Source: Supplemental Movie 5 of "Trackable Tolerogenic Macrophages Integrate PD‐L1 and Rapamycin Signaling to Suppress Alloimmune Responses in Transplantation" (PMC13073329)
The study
The authors modify mouse RAW264.7 macrophages with IFN-γ (to raise PD-L1) and an azide sugar (for surface tagging), let them take up PLGA nanoparticles carrying rapamycin, and test them as a cell therapy in mouse skin grafts.

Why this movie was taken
It appears to belong to the live-cell confocal imaging of nanoparticle handling by these cells in culture, with or without the inflammatory stimulus LPS. The frames are labelled "Untreated", so this is probably the condition without LPS. The text cites only Movies 1 and 2 by number, so the exact role of this file is inferred. Red is most likely DiI, a dye carried by the nanoparticles in place of the drug; no other channel is shown, and cell outlines are not marked. A thin red circle is drawn on the image; its meaning is not explained. Single panel, 50 frames. Scale bar 20 µm (a second bar at lower left reads 29.2 µm). The frame interval is not given.

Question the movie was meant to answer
How does the red nanoparticle signal behave over time, in position and brightness, in cells without the stimulus?

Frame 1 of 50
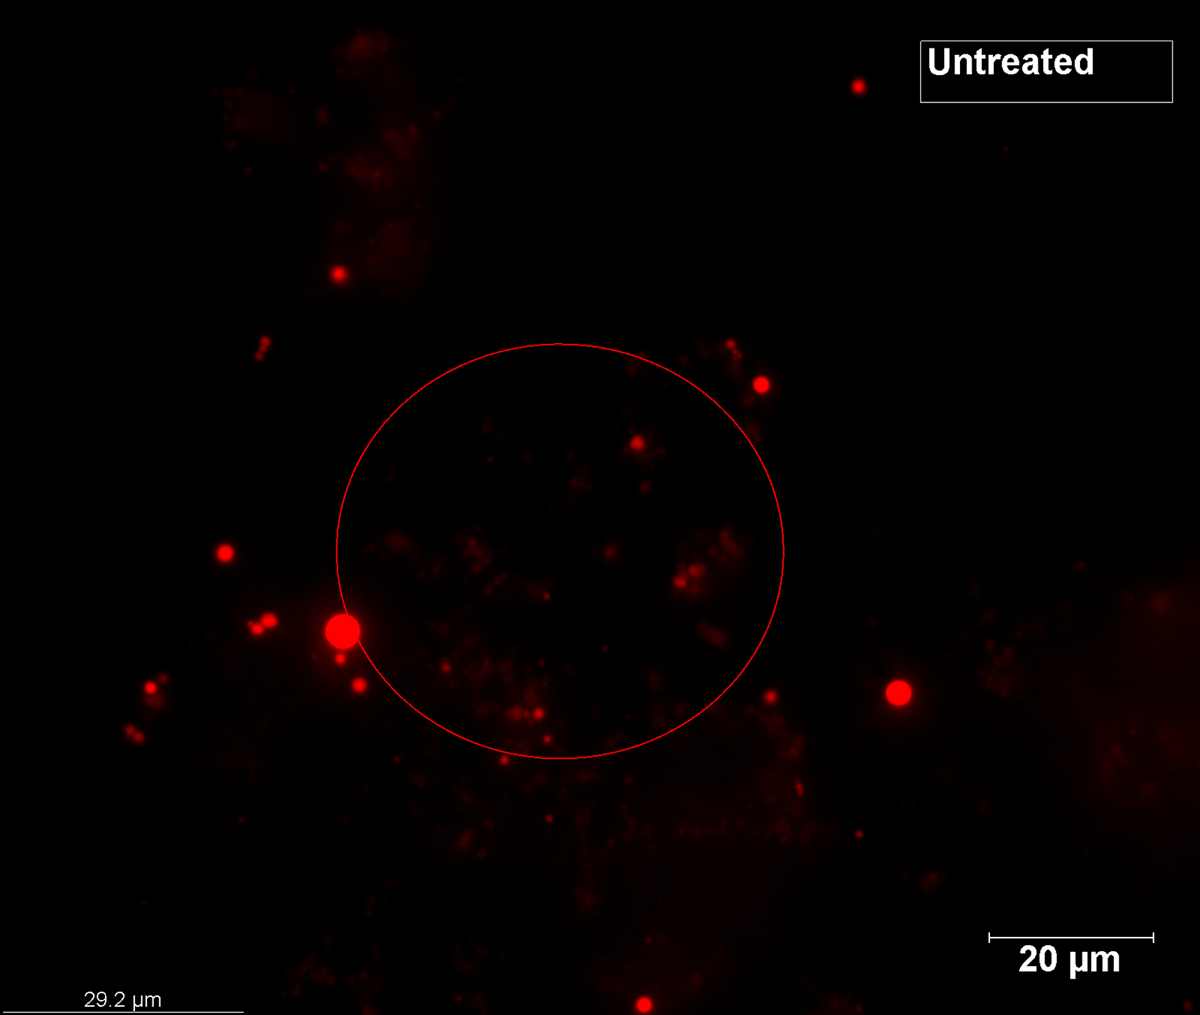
Macrophages are professional eaters: RAW264.7 cells engulf particles at the plasma membrane, enclose them in vesicles and pass these inward along microtubules, where they acidify and fuse with lysosomes. PLGA hydrolyses slowly, so a loaded cell can act as a drug depot, releasing rapamycin over time. Here DiI probably stands in for the drug. DiI is lipophilic and could in principle move into cell membranes, although in other work it stayed stably in PLGA particles in watery and lipid media (PMC8399891). The movie asks whether unstimulated cells, probably without LPS, hold, move or lose this cargo.

At the start, the cargo is already unevenly distributed. The matching transmitted-light movie places the faint puncta within the outlines of macrophages, many on dark granules, and the weak haze over rounded cells stacked out of focus. Uptake is therefore well supported, though particles lying on a cell are not excluded. At the circle's far side from the largest body, puncta crowd into the blunt end of an elongated cell, or tightly joined pair, with two nuclei. The much brighter bodies are too big for single nanoparticles. The largest, about 4 µm across, is one smooth sphere, probably oversized PLGA rather than a clump; some bodies lie in open medium and others against cells. The drawn circle, about 54 µm wide, encloses several cells and a gap between them. One frame cannot show transport or release.

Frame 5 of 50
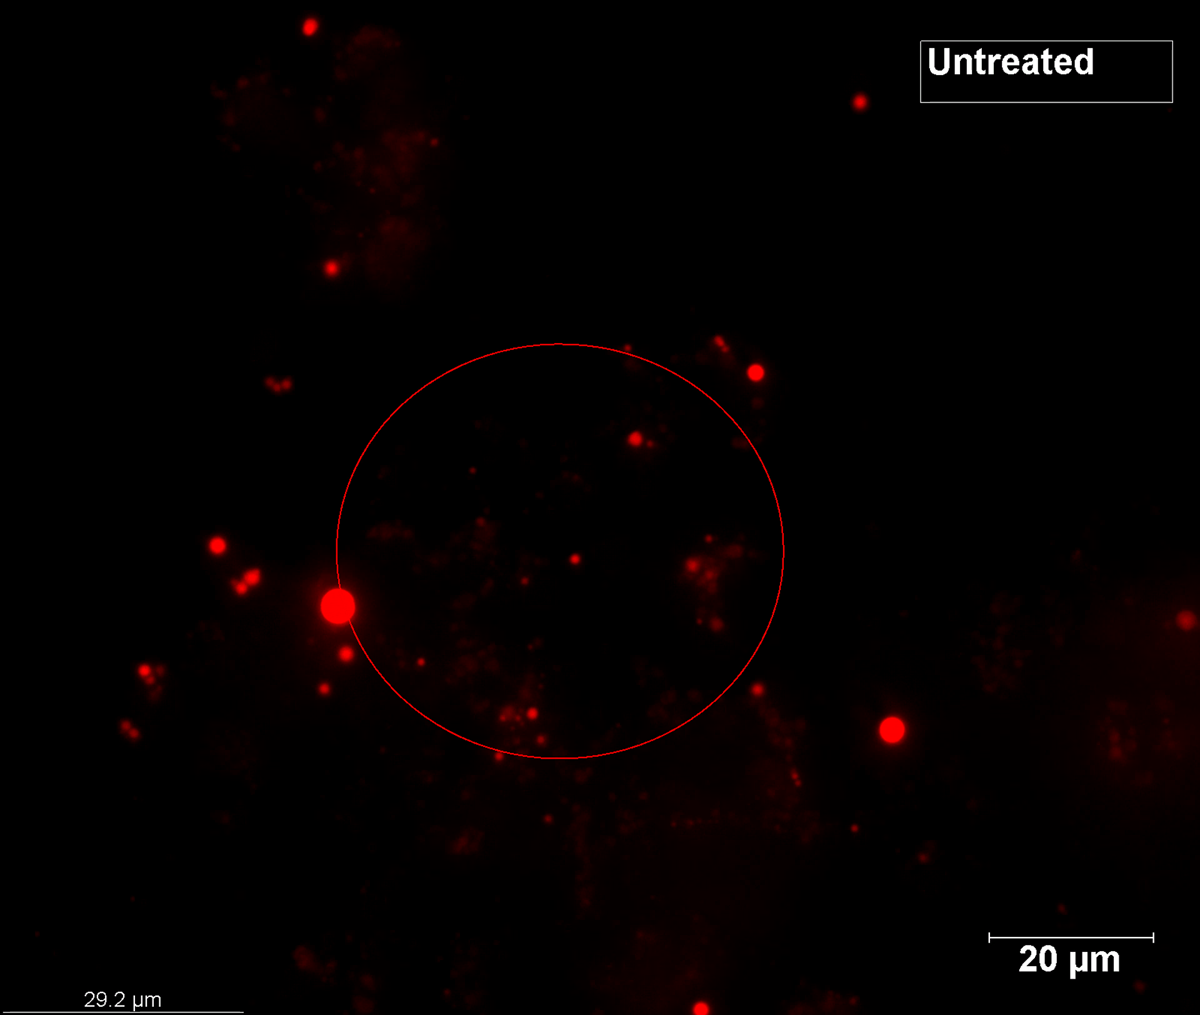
The cargo splits into two mobility classes. In the macrophages, faint puncta stay within their cells and rearrange slightly. This fits endosomes and lysosomes confined by crowded cytoplasm and cytoskeleton, though motor-driven runs cannot be distinguished from jiggling here. At the circle's far side, the transmitted-light view shows the two nuclei of the elongated cell (or joined pair) moving about 2.5 µm outward while most vesicles stay in its blunt end, so the cell body is already shifting ahead of its cargo.

Many brighter bodies wander independently. The largest sphere moves a few micrometres and partly reverses, while a triplet and a doublet tumble as intact groups. They lie in medium beside the cells and not inside them, so Brownian motion of loose PLGA explains both the independent paths and the tumbling. Another body drifts in from beyond the upper edge rather than forming here. By contrast, a bright body in a rounded cell of the upper group barely moves.

One punctum, sitting against the margin of a cell near the circle's centre, becomes sharper and brighter, more likely by entering focus than by gaining dye. The cells show no clear sustained loss of DiI, so release is not evident.

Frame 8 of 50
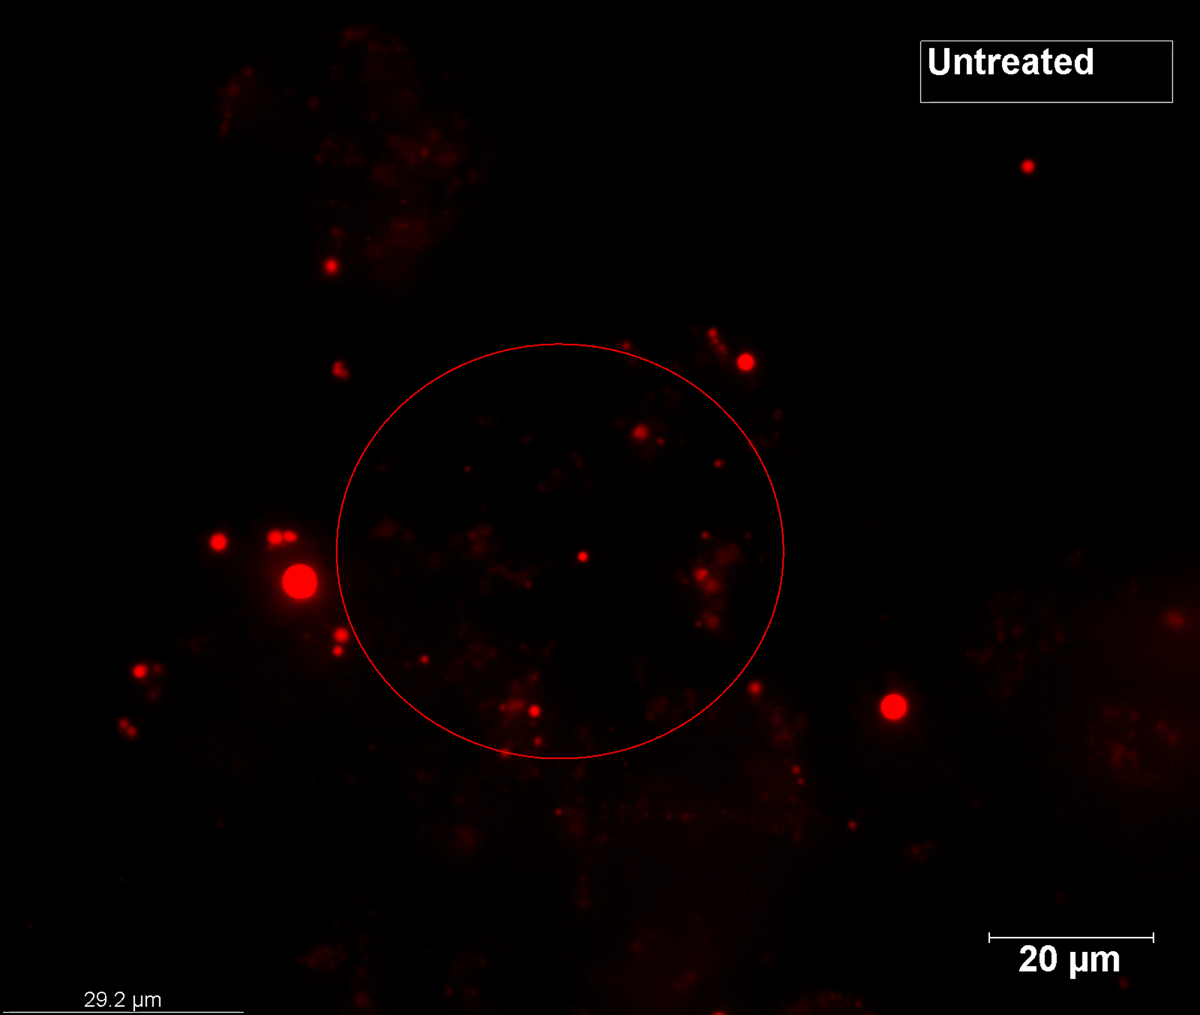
The upper group of macrophages begins to spread: the transmitted-light view shows cells pushing out ruffled margins, and the group's outermost faint DiI moves several micrometres outward. Its texture turns less hazy and more granular as vesicles spread with the flattening cells; nothing here shows dye release.

The DiI cargo now separates into freely moving, held and cell-confined pools, so brightness alone does not predict mobility. One isolated body travels about 22 µm away from the cells in three frames, always in the same general direction. It lies in open medium, so local flow or diffusion could carry it. The largest sphere stays put for a frame, then shifts about 5 µm, and the doublet and triplet keep tumbling as loose PLGA would. The second-largest moves about 1, 3 and then 4 µm through the cell-free gap beside the elongated cell. Other equally bright bodies barely move: one in open medium near the largest sphere is probably stuck to the dish, while others lie on or in cells.

Two small bodies beside the largest sphere close from about 5 to 2 µm and stay close for two frames, perhaps sticking together or only overlapping in projection.

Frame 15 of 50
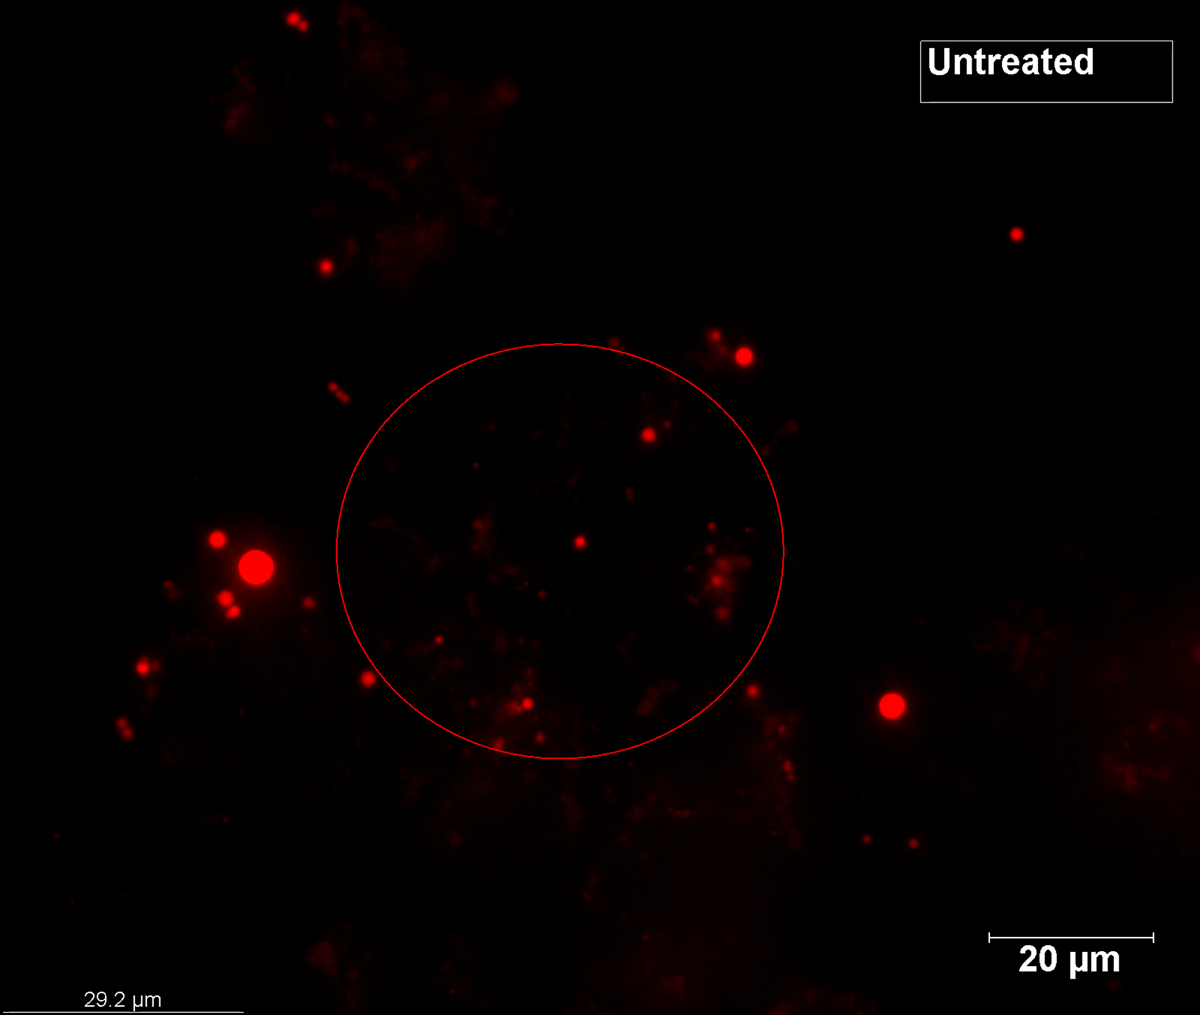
The upper group of macrophages spreads strongly and carries its cargo outward. In the transmitted-light view, a rounded cell flattens into a broad sheet and a neighbour narrows into a spindle, while the outermost faint DiI advances about 5 µm and the compact patch opens into separate clusters. The weaker haze fits thinner cells with fewer vesicles out of focus. At the circle's far side, the elongated cell's nuclei move about 2.5 µm farther outward, the vesicles lag, and the end that holds them thins into a sheet.

The loose PLGA keeps diffusing. The two small bodies near the largest sphere part steadily to about 12 µm, so they only touched or overlapped. The doublet swings around the largest sphere at a constant spacing of roughly 2 µm, and the triplet tumbles from a compact spot to an extended chain, as bonded particles would. The isolated body pauses, jumps about 8 µm back and partly reverses, favouring Brownian wandering over steady flow.

The second-largest body now stays within about 0.2 µm throughout, although no cell lies over it in the gap. It has probably stuck to the dish or to an invisible tether. Without a general decline, DiI release is not evident.

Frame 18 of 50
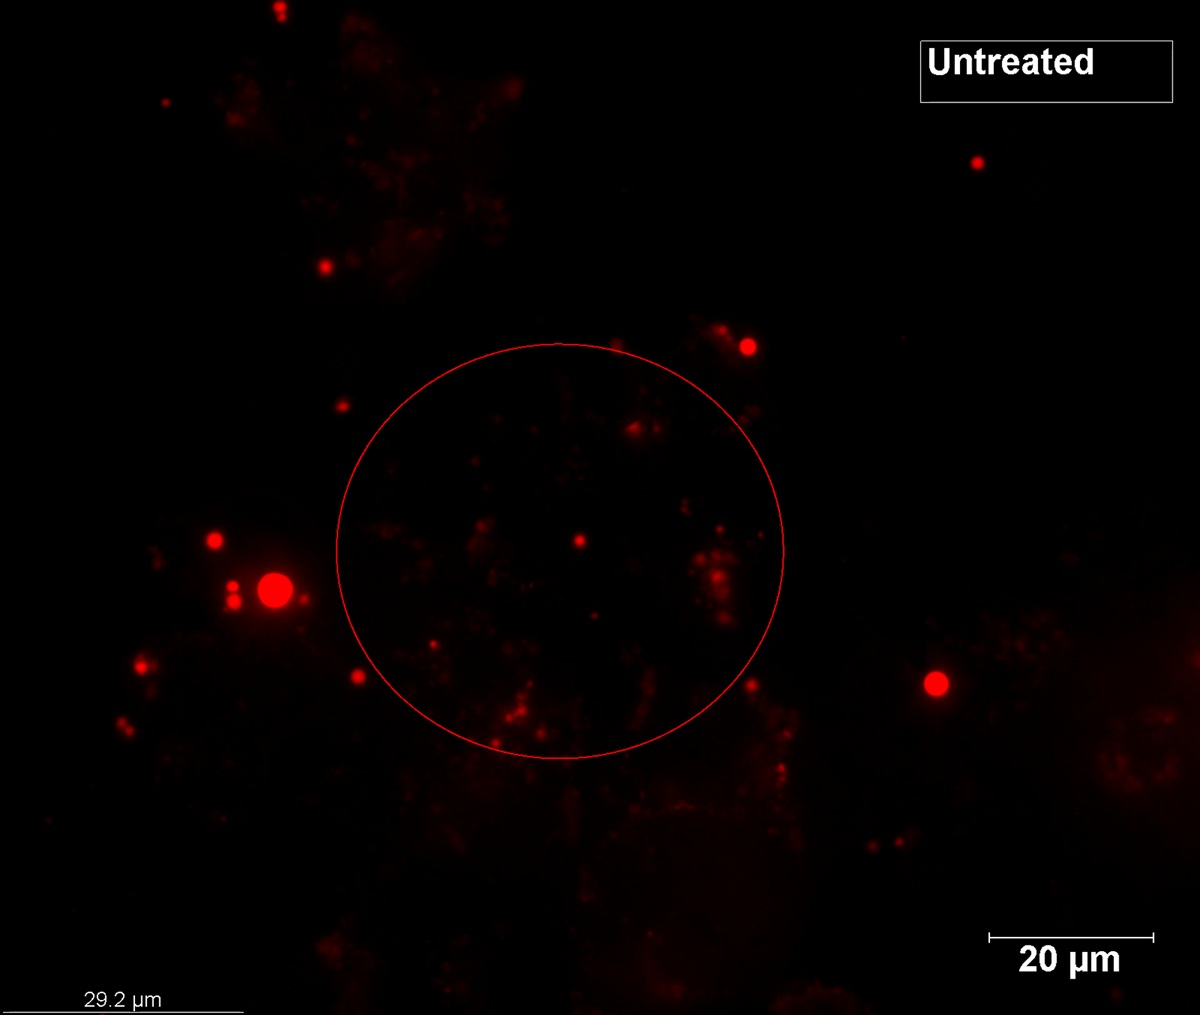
A parked particle comes free. After staying fixed, the second-largest body moves about 2.7 and then 3.3 µm in a similar direction and ends against the concave margin of the elongated macrophage. Its bond to the dish or tether was therefore reversible; a pull or push by that cell, diffusion or a local current could all explain the move. Stage drift cannot, because several bright bodies barely shift.

The isolated body zigzags in open medium, with steps of about 5, 3 and 8 µm in differing directions, which further supports Brownian motion over steady flow. The triplet goes from an extended chain through a bent shape to a single spot, so either its joints flex or it was already bent and turned.

In the circle's upper part, one bright body lies where a rounded macrophage meets a spread one. It dims and becomes irregular as it shifts about 2 µm, probably leaving focus, since no broad dye loss follows. The elongated cell's nuclei move about a micrometre farther from the circle, and its vesicles rearrange behind them. The upper cells hold their new spread shape, with no general loss of signal.

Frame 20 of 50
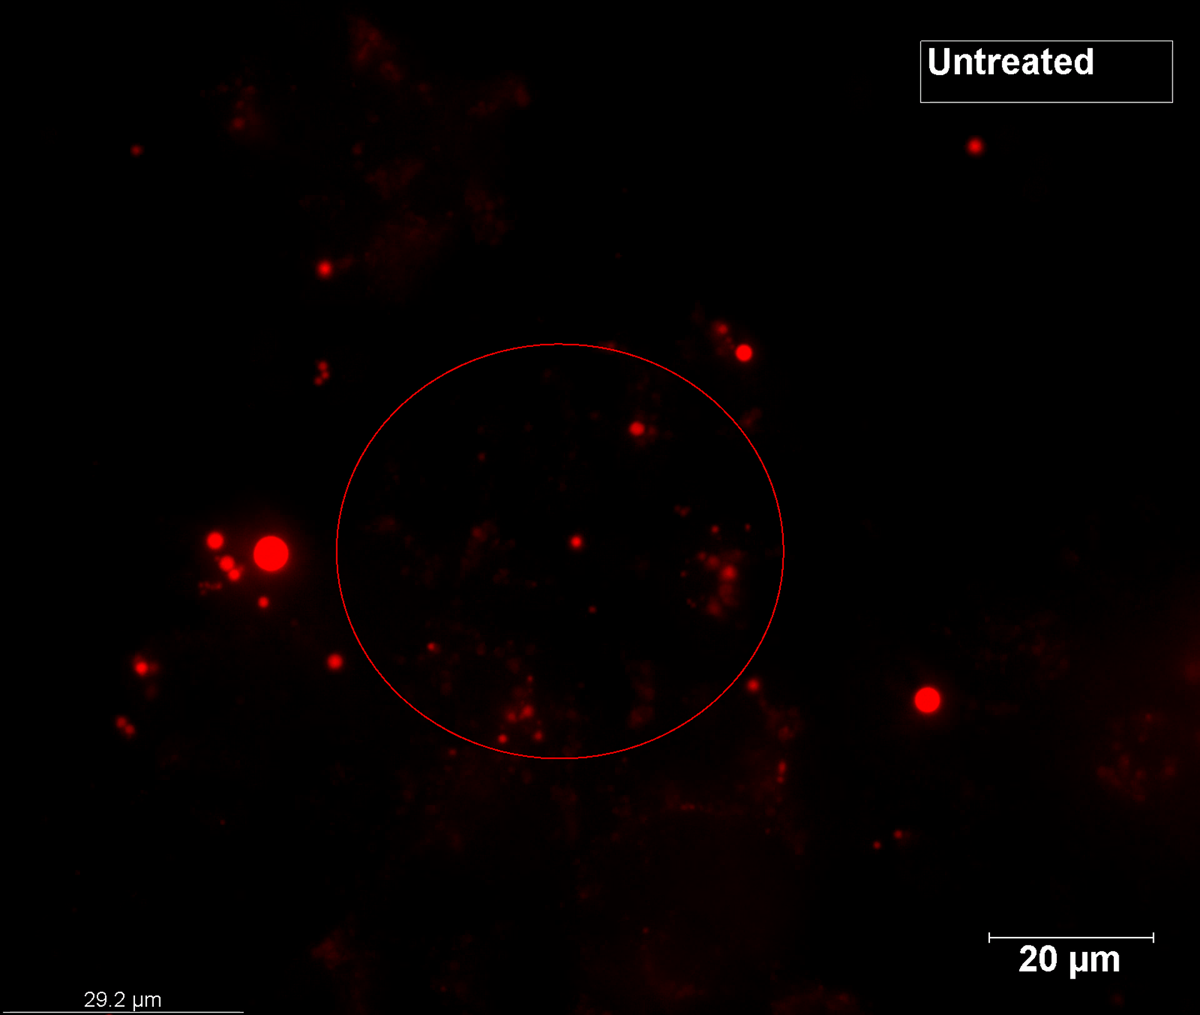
The loose PLGA keeps moving as independent bodies. The largest sphere stays in place for a frame, then moves about 4.5 µm, while a bright neighbour 7–9 µm away in open medium, probably stuck to the dish, does not move. The second-largest leaves the elongated macrophage's margin in two steps of about 2 µm, so contact with that cell did not lead to capture. The isolated body steps about 5 µm out and nearly back again. With no shared direction, Brownian wandering fits better than flow. The doublet turns without separating, and the triplet reopens from one spot into three beads, so it had been seen end-on or out of focus rather than fused.

A small body at the edge of the cell mass also reverses. The body where the rounded and spread cells meet, in the circle's upper part, is round and sharp again, which supports the reading that its dimming was defocus rather than lost DiI. Puncta in the macrophages shift by a micrometre or so within the same cells, as expected for vesicles in crowded cytoplasm, and show no general loss of signal.

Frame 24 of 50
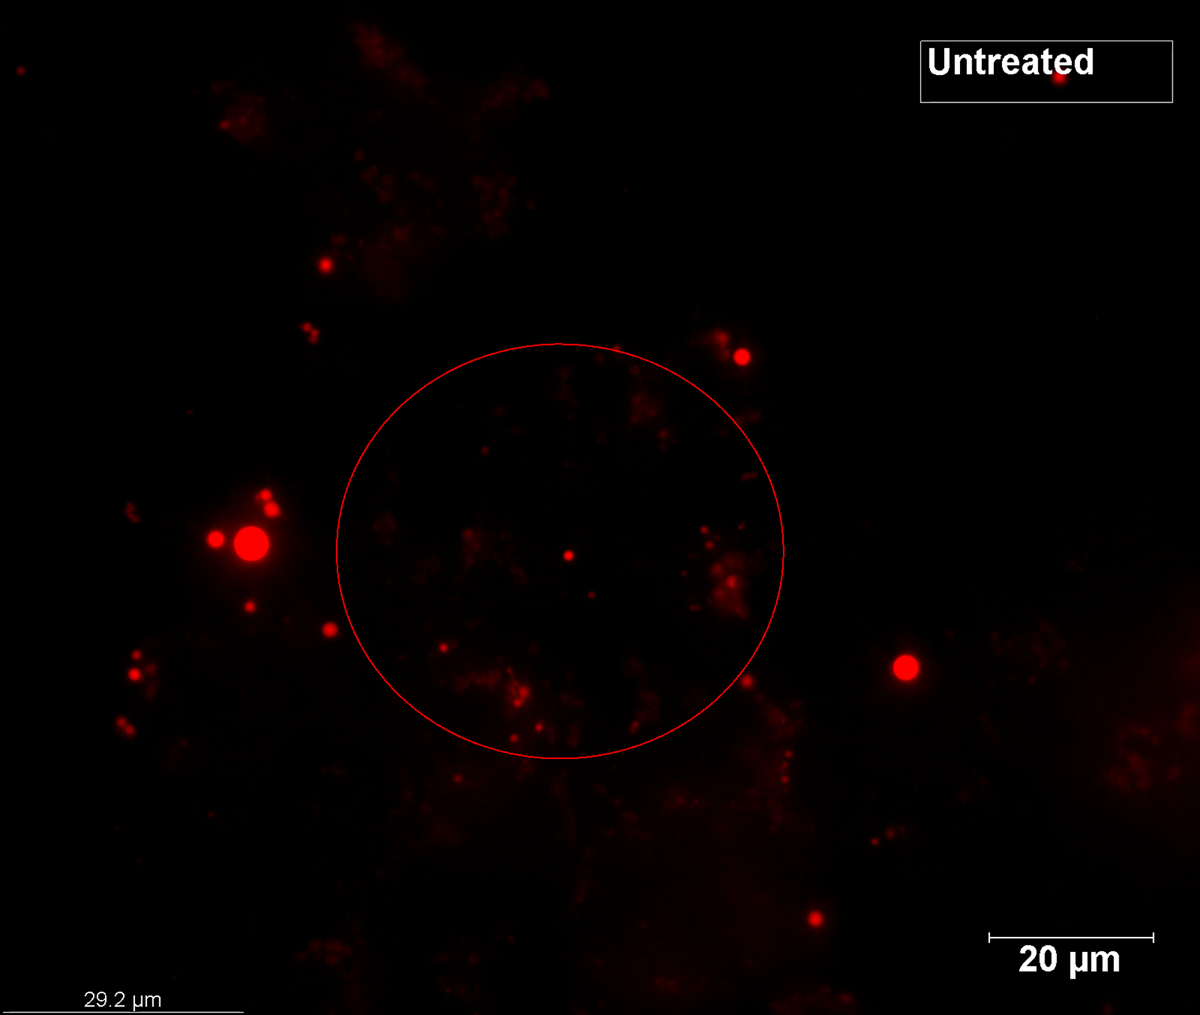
The macrophages keep remodelling with their DiI cargo inside them. In the upper group, the flattening cell extends, and a weakly labelled body about 2 µm across near its front is carried about 2.5 µm outward. Behind it, the spindle-shaped cell's vesicles gather toward its tip and look brighter as they crowd together.

Loose PLGA diffuses past. The doublet swings from one side of the largest sphere to the other, between it and the stationary neighbour, at a near-constant spacing of about 2 µm. It sticks to neither, so close contact does not ensure clumping. The largest sphere then shifts about 3 µm toward that neighbour. The second-largest moves nearly 5 µm, back to the elongated macrophage's concave margin. The isolated body moves about 13 µm farther out in two bursts, and loose cargo enters at the lower edge.

The body at the junction of the rounded and spread cells gives way to a granular haze against the rounded cell. Its earlier recovery and this residual haze favour displacement out of focus, perhaps over or under that cell, although dye loss cannot be excluded. Bulk release is not evident.

